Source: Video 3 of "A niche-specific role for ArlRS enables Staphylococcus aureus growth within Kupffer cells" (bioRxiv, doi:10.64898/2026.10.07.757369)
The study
The authors infect mice through the bloodstream with Staphylococcus aureus and image the liver of living, anaesthetised animals by spinning-disk intravital microscopy. They test what bacterial two-component systems (sensing and gene-regulation pathways) do during infection of Kupffer cells, the resident macrophages of the liver.

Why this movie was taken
It covers the early period after injection for two strains, shown one after the other: first wildtype MW2, then ∆XV, a mutant of MW2 lacking all 15 non-essential two-component systems. C57Bl/6 mice received 5×10^7 CFU intravenously at 1 minute. Purple (pale lilac to white where bright): Kupffer cells, F4/80 AF750. Green: S. aureus expressing GFP; the source of the dim green tissue background is not stated. Imaged at 10×, about 25 min per recording according to the caption. A title card opens the file; the clock is at top right and the scale bar, at bottom left, appears to read 40 µm.

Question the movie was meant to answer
How do bacteria of each strain behave relative to Kupffer cells after injection, and do the two strains differ?

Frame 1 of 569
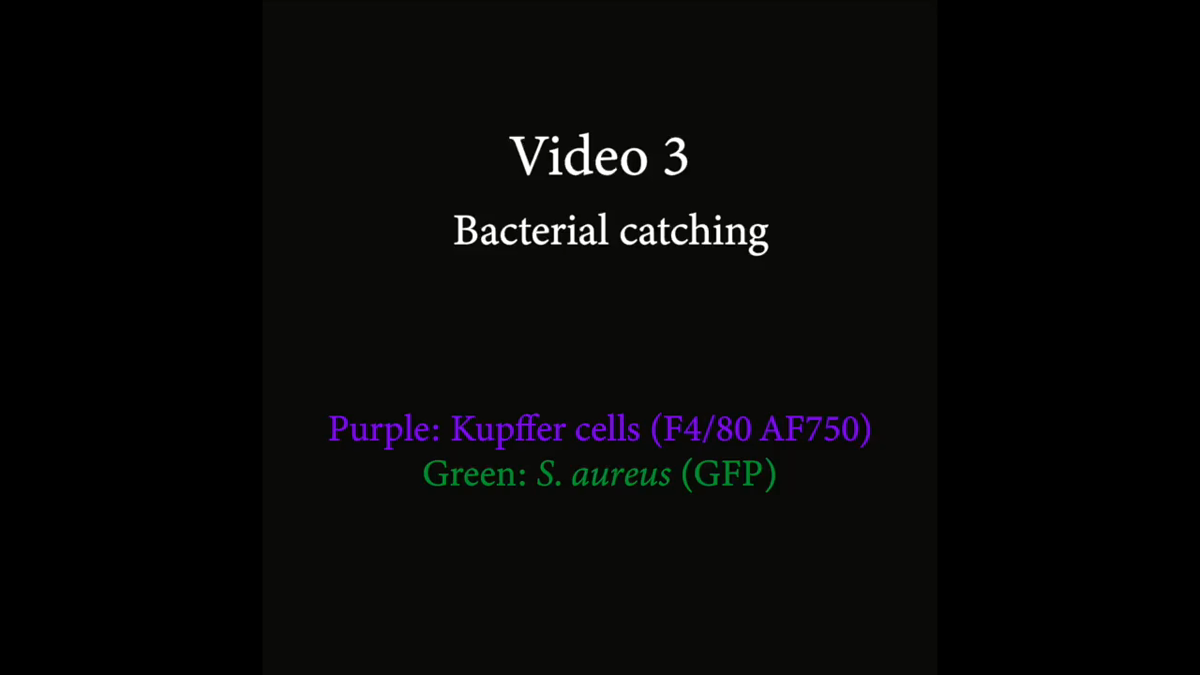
Kupffer cells are macrophages that live inside the liver sinusoids, the narrow capillaries that carry portal and arterial blood past the hepatocytes. They are anchored to the vessel wall with their bodies and processes in the slow-moving blood, so they can filter particles straight from the flow. In earlier mouse work, they removed most intravenous S. aureus within minutes. Scavenger receptors, complement receptors such as CRIg (which has also been reported to bind Gram-positive lipoteichoic acid directly) and shear flow together decide whether a passing coccus sticks; engulfment and phagosomal killing follow.

The bacterium's side is what varies here. Two-component systems pair a membrane sensor kinase with a response regulator and adjust the cell wall, surface proteins, toxins and stress defences. ∆XV lacks all 15 non-essential ones, so it could present a different surface to its captor. Alternatively, capture may depend mainly on host receptors and conserved wall components, with sensing mattering only later, inside the phagosome.

This frame shows no tissue yet, only a card titled "Bacterial catching" naming F4/80 for Kupffer cells and GFP for S. aureus. It therefore gives no evidence about the liver's state. The useful baseline will be the sinusoids before injection at 1 minute.

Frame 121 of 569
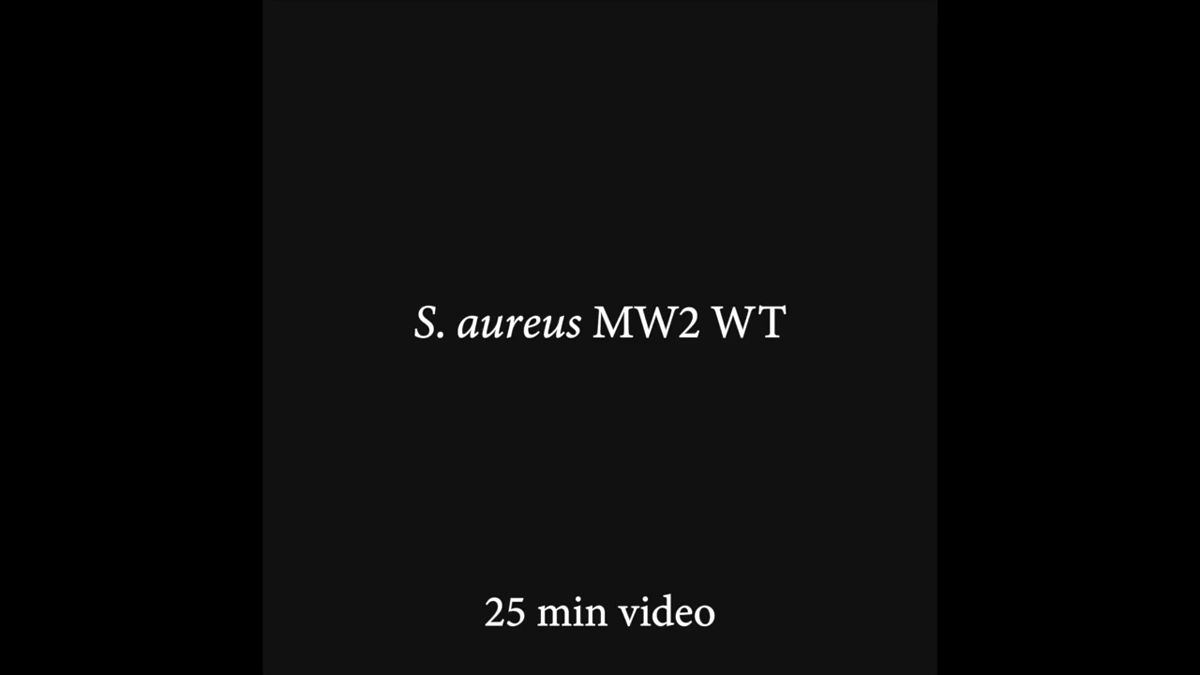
Wildtype MW2 comes first, so the coming recording sets the reference: how Kupffer cells handle a strain with its sensing systems intact. No liver tissue has been shown yet; this is a card naming the strain and a 25 min recording, so nothing can be said about capture.

MW2 is a community-acquired MRSA strain of the USA400 lineage, known from other work to produce abundant secreted toxins under control of the Agr and SaeRS two-component systems. Twenty-five minutes is roughly one S. aureus doubling even in rich medium. A rise in GFP on Kupffer cells in that window would therefore mostly report bacteria arriving from blood, with little from growth. It is also short for new gene expression to remodel the cocci, so any early strain difference would probably reflect the surface they carried in from culture.

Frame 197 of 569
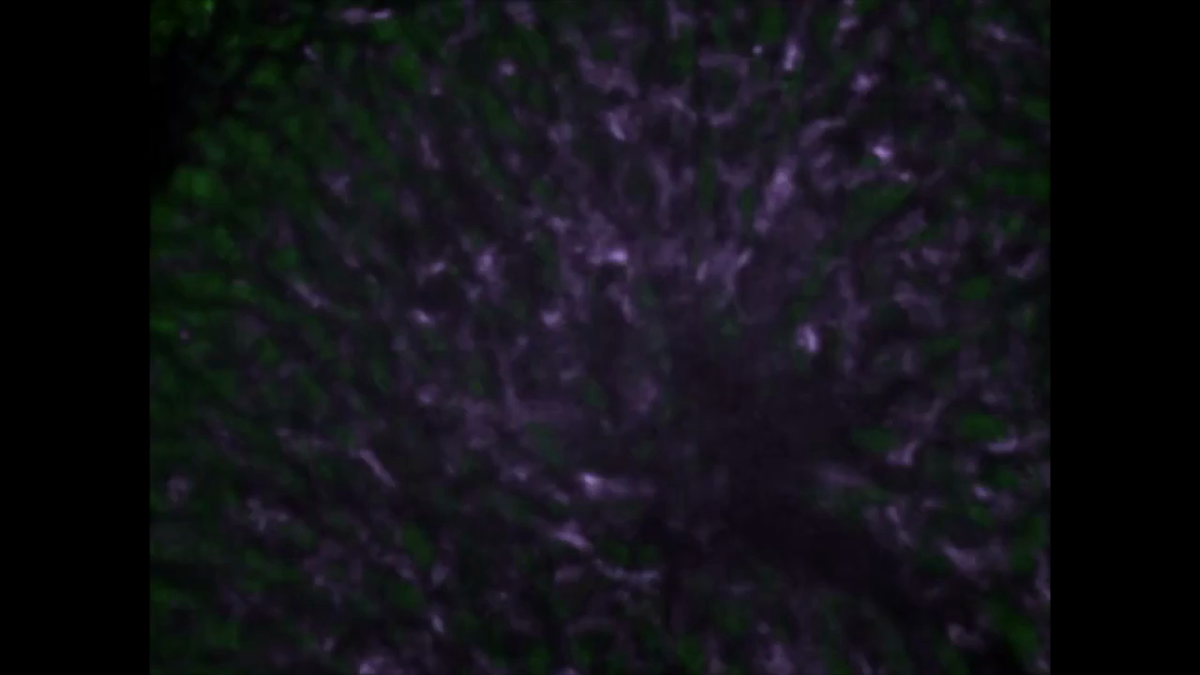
The liver appears here in what looks like its uninfected state: Kupffer cells are spread through the sinusoids, and none carries a distinct GFP focus. No clock is visible, so placing this first image before the injection at 1 minute is an inference. It is also dim and soft, so faint or single cocci could be missed.

Many F4/80-positive cells are elongated or branched, as expected of macrophages stretched along narrow capillaries, where they expose much membrane to passing blood. They line up in rows converging on a dark area with little F4/80, probably a larger vessel such as a central venule, though a portal vessel or poor focus is possible. The broad, dim patches between them are probably hepatocyte autofluorescence, since they are cell-sized and lie outside the F4/80 network; hepatocytes also appear this way in other intravital liver imaging (PMC4389265). Captured bacteria should instead appear as compact, bright GFP spots that stay on Kupffer cells.

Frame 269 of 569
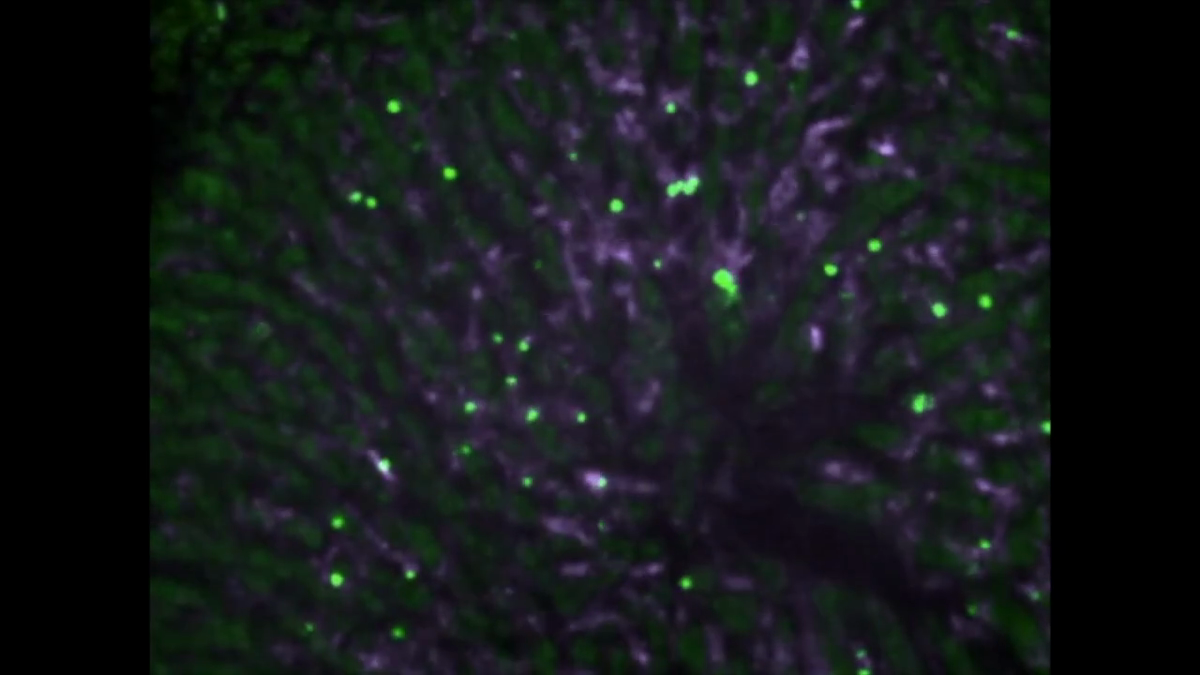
Wildtype MW2 has entered the liver circulation and is being held in the sinusoids. The first GFP appears at frame 205, about 1:15 if the 25 min are spread evenly over the images, which supports the earlier reading of the first image as pre-injection. Capture is fastest at once: roughly half of the some 44 foci now present are in place within a minute, and additions then slow. That fits a blood-borne pool being depleted. Long streaks inside the dark vessel in the first two images with bacteria are cocci travelling in blood, so the vessel is perfused; its fast flow and scarcity of macrophages would explain why almost nothing arrests there.

Most established foci stay put, so the bacteria are firmly bound or already engulfed; this view cannot separate the two. A few do not: one bright focus holds for several minutes and is then gone within one image, which suggests detachment. Several foci sit on F4/80-positive cells, pointing to Kupffer cells as captors. Others show little F4/80 beneath them: GFP may mask a dim process, or endothelium may hold some.

Some sites catch repeatedly: one focus gains a neighbour, then a third that closes up against them. This suggests successive arrivals gathered by one Kupffer cell, rather than growth.

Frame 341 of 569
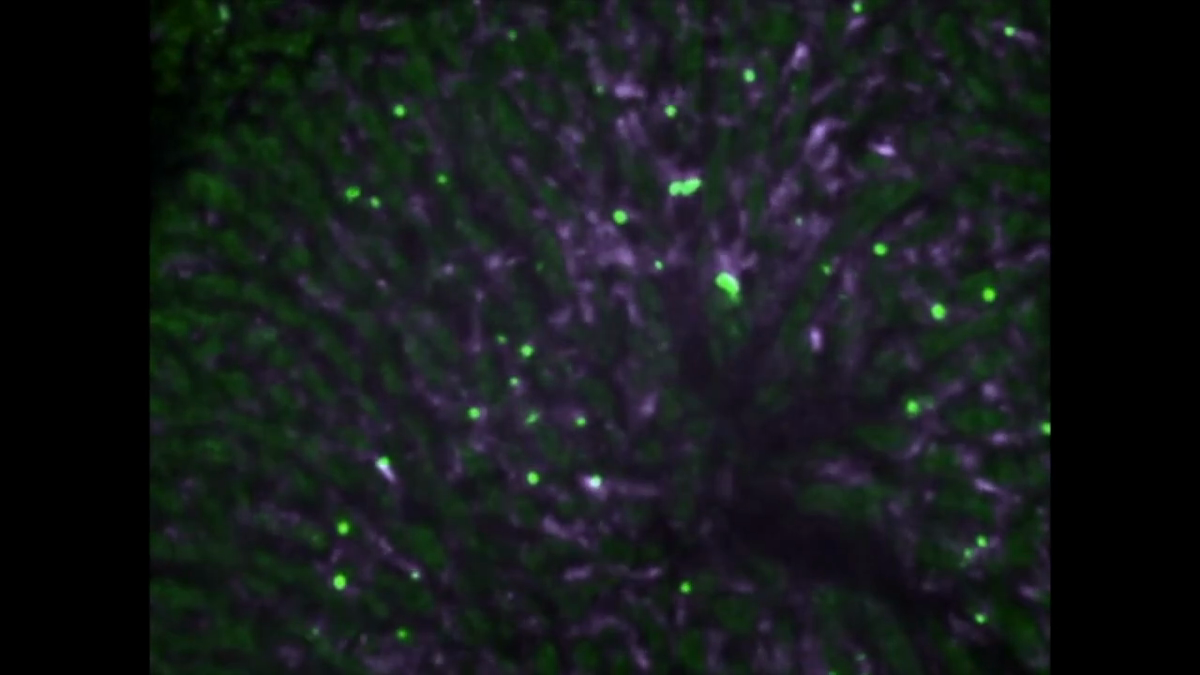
The wildtype cocci have moved from arrival to retention: most foci stay on the same Kupffer cells or sinusoid segments, and few bright ones are added. That supports a depleted blood pool. GFP does not rise generally, so there is no sign of net bacterial growth.

Some captured bacteria are still being rearranged. The three-part cluster closes into two touching bodies, and the largest focus draws its side lobe into one compact mass beside a branched F4/80-positive cell. Kupffer cells are probably pulling in bound bacteria or merging phagosomes, although this magnification cannot show engulfment.

Retention is not perfect. A bright focus near the dark vessel drops abruptly to a faint remnant while its neighbour stays bright, and another, farther upstream if that vessel is a central venule, dims the same way. Bacteria may have detached, moved out of the focal plane or lost GFP in an acidifying phagosome. The suddenness fits detachment or movement better than gradual quenching, and killing cannot be inferred.

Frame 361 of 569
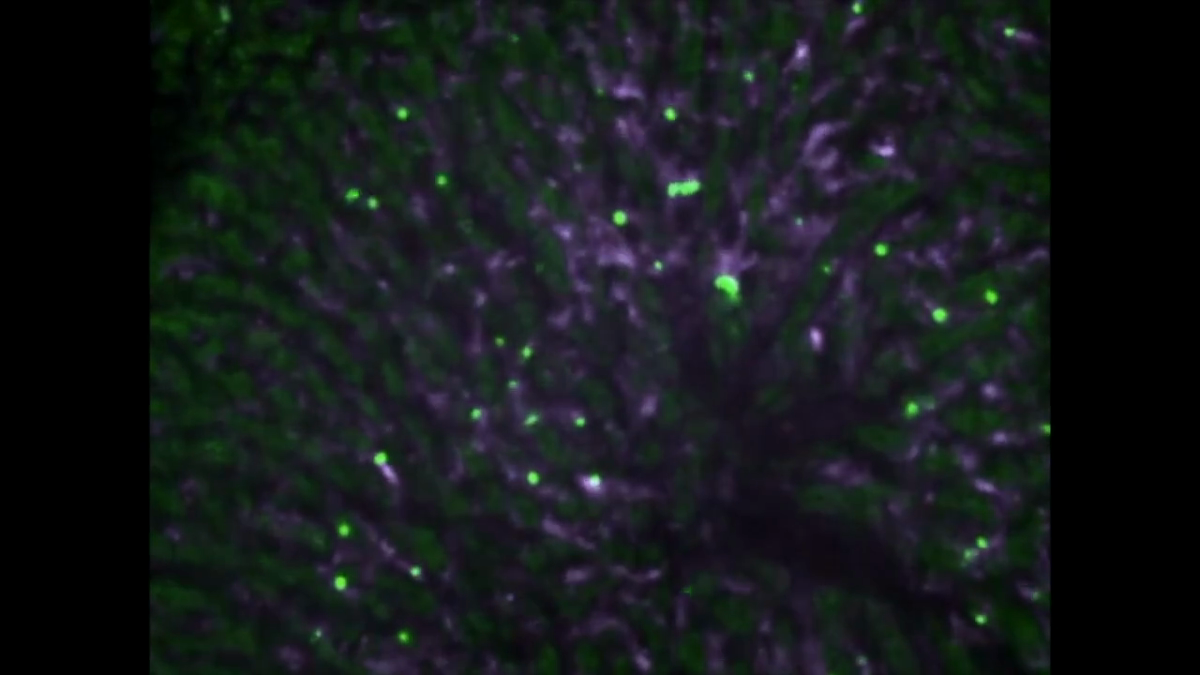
Wildtype MW2 remains in the retention phase: nearly all foci hold their positions and no new bright site is clearly established, so capture from blood has largely finished in this field. GFP does not rise overall, so net growth is still not evident.

Held bacteria can still move with or over their captor. On one strongly F4/80-positive cell, the GFP focus shifts early to the cell's tip and stays there, against the slight drift of its neighbours, leaving the elongated body distinct behind it. The macrophage may be repositioning bound or engulfed cocci, or changing shape itself. The cluster again shows about three lobes, so its earlier closing was probably close packing of separate groups, not phagosome fusion.

One focus below the dark vessel flickers: it dims and returns, dims for three images, is bright again in the next-to-last image and dim in the last. Such recovery at a fixed site points to a held body moving through the focal plane or swinging on a loose attachment, and argues against GFP quenching, loss or killing. Another, upstream if the vessel is a central venule, dims without vanishing, which does not demonstrate killing either.

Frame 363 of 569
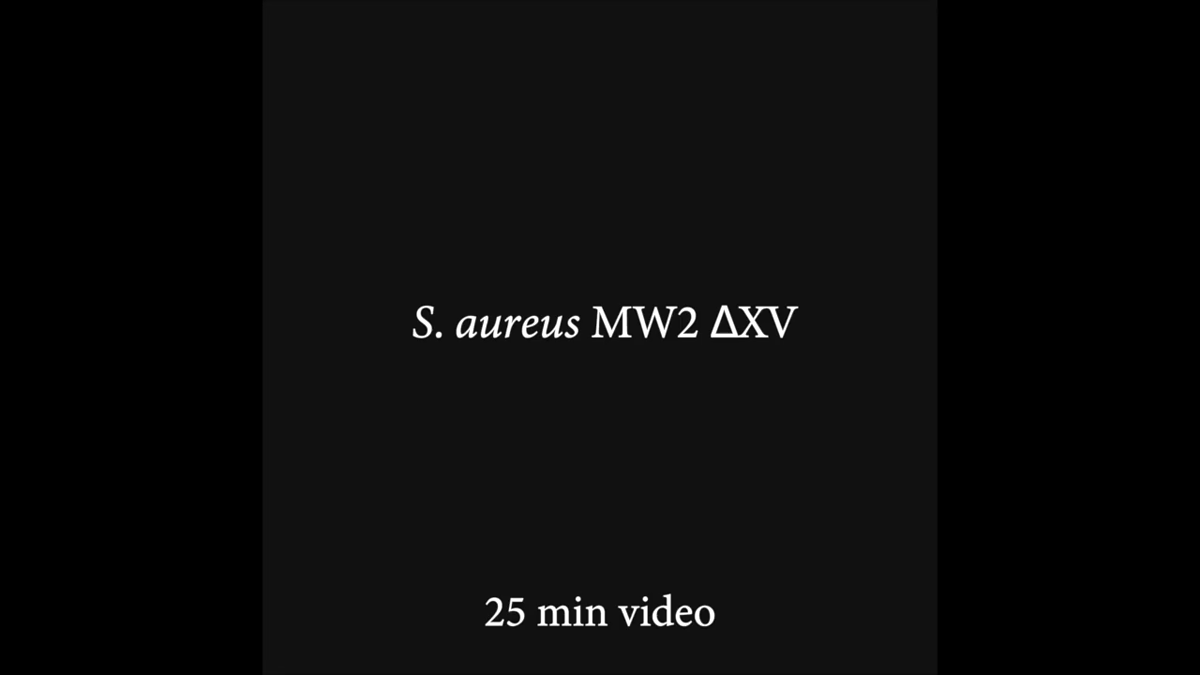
The comparison now passes to ∆XV. The wildtype recording ended with MW2 still held as discrete foci on or beside Kupffer cells and the large vessel nearly clear, so its reference is early arrest followed by mostly stable retention. This card shows no tissue and says nothing yet about the mutant.

From other work, ∆XV keeps only WalKR, the essential system governing cell-wall turnover, and can still grow in culture. Losing GraRS could lower D-alanylation of teichoic acids and so alter surface charge, while losing SaeRS, Agr and ArlRS could change surface proteins and clumping. If capture depends mainly on conserved wall polymers, host receptors and flow, ∆XV should arrest just as fast. Slower accumulation, more detachment or differently sized foci would point to regulated surface features. Focus counts alone will be weak evidence, since Kupffer cell density and vessel layout vary between fields.

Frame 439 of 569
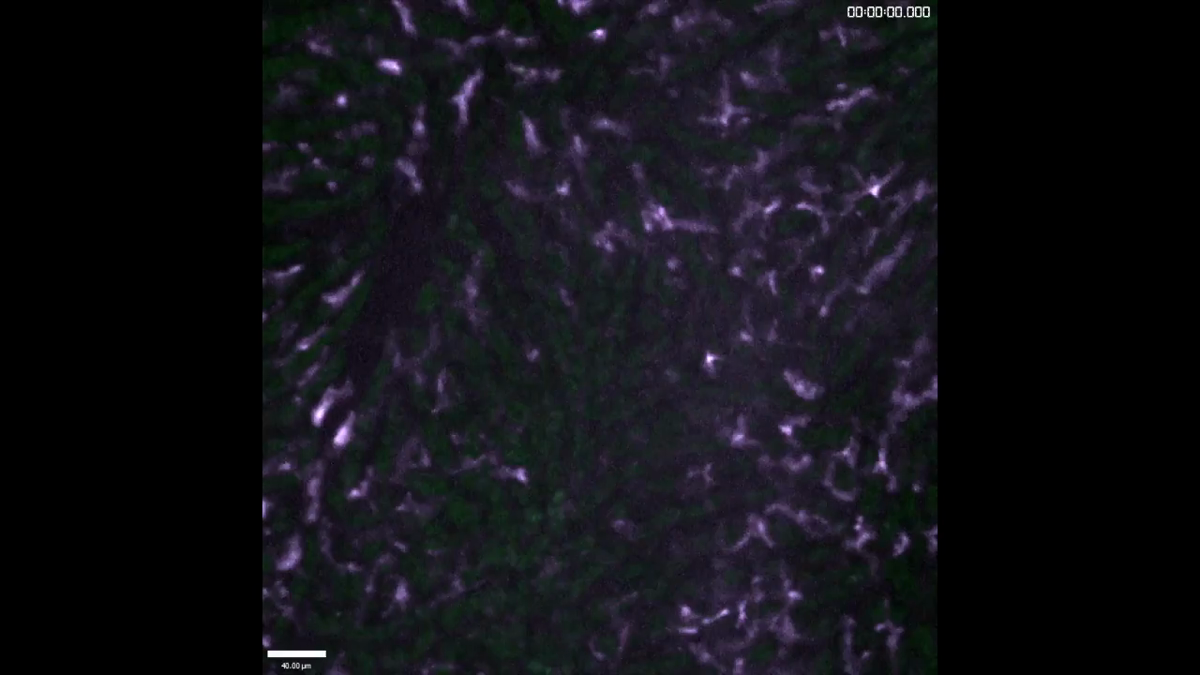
The liver shown here has not yet met ∆XV: the clock reads zero, a minute before injection, and no Kupffer cell carries a compact GFP focus. The dim signal between the macrophages is therefore not injected bacteria, which supports the earlier reading of hepatocyte autofluorescence.

The capture surface resembles the wildtype field in kind. F4/80-positive cells are elongated or branched along sinusoids, and several align toward a dark, macrophage-poor vessel, probably a central venule. Their distribution is uneven, however: they are dense on the side away from the vessel and sparse in the middle of the field. In other mouse work, Kupffer cells are enriched toward the portal side of the lobule, which may contribute, though uneven focus or labelling could too. Few foci in that sparse patch would thus say little about ∆XV; the fairer test is arrest and retention where Kupffer cells are plentiful.

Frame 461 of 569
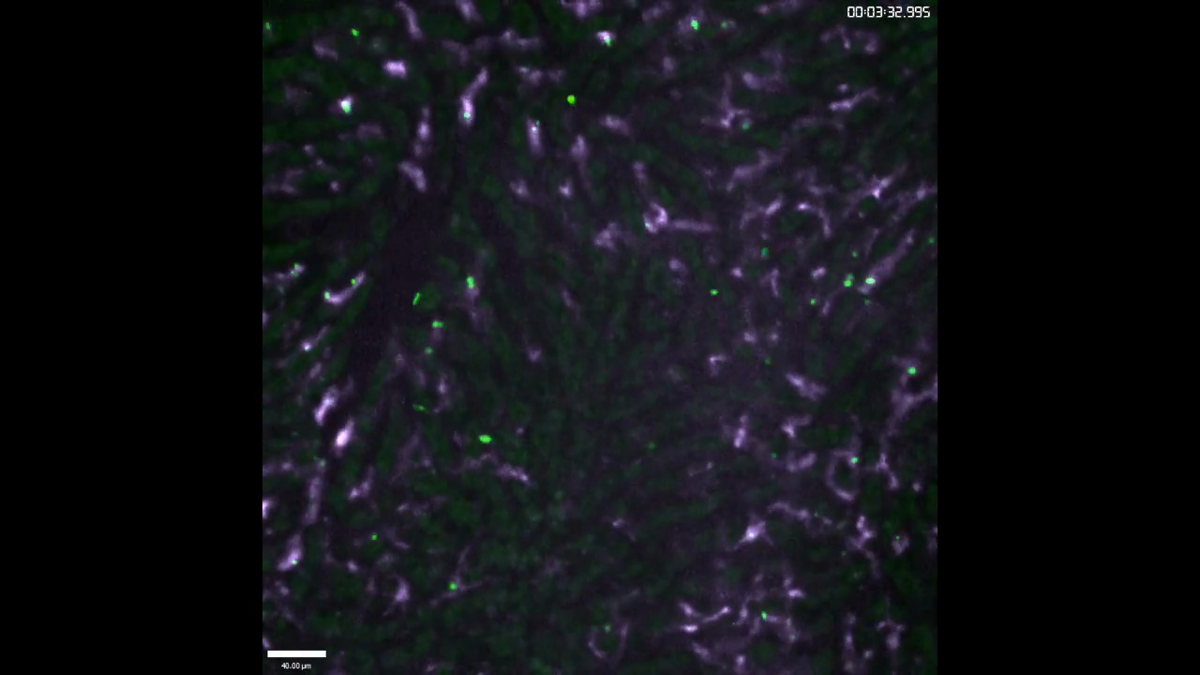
∆XV cocci have entered the liver and Kupffer cells are catching them promptly, so losing the 15 sensing systems has not abolished arrest under flow. The first GFP signals are present by 1:17, within about 20 s of the stated injection, and compact foci then accumulate through 3:33. Several sit on F4/80-positive cells and hold position once bound. One elongated macrophage beside the large vessel keeps a focus at one tip and later gains another at its opposite end, so a single cell can capture repeatedly.

Cocci still travelling in blood appear as streaks, probably because they move during the exposure. Streaks inside the dark vessel confirm that it is perfused, and they continue to 3:33, so the circulating pool is not yet exhausted. A bright focus in the F4/80-poor patch also stays put, suggesting an unlabelled captor, endothelium or a lodged clump. This early pattern resembles wildtype, but one field cannot establish equal capture rates.

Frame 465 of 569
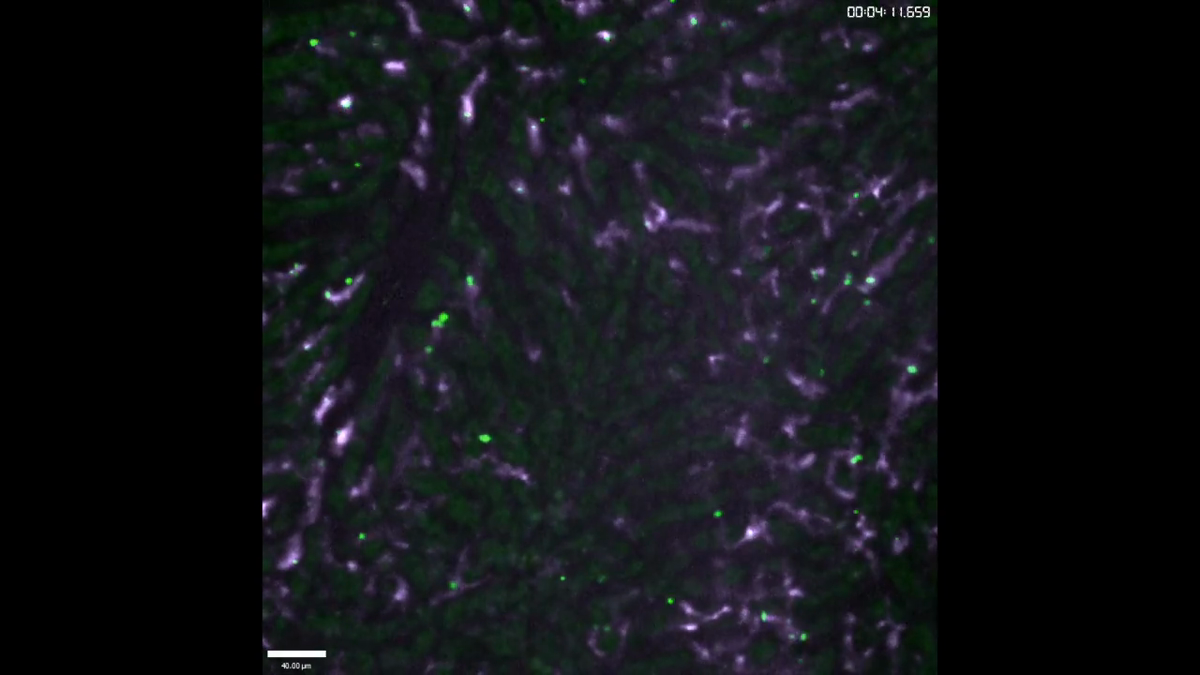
Kupffer cells are still adding ∆XV cocci, and sites that already hold bacteria are gaining more. On the ring-shaped cell in the macrophage-rich region, one GFP focus becomes a bright two-lobed body by 3:52 and holds to 4:12. Beside the large vessel, a held focus gains an adjoining one just as abruptly. Steps this fast must be new arrivals or nearby cocci drawn together, because division is far too slow. Wildtype showed the same repeated catching, so the mutant retains it.

Not every contact lasts. Some small foci seen at 3:33 or 3:52 are gone or displaced at the next time point, while the established ones stay, including the bright focus in the F4/80-poor patch. The transient ones were probably passing in blood or only loosely tethered. Bright streaks are absent, but a faint one still lies in the large vessel at 3:52, so some cocci continue to circulate; at one image every 19 s most passages would be missed anyway. The brief F4/80-channel flare at 3:52 is probably optical, not a macrophage response.

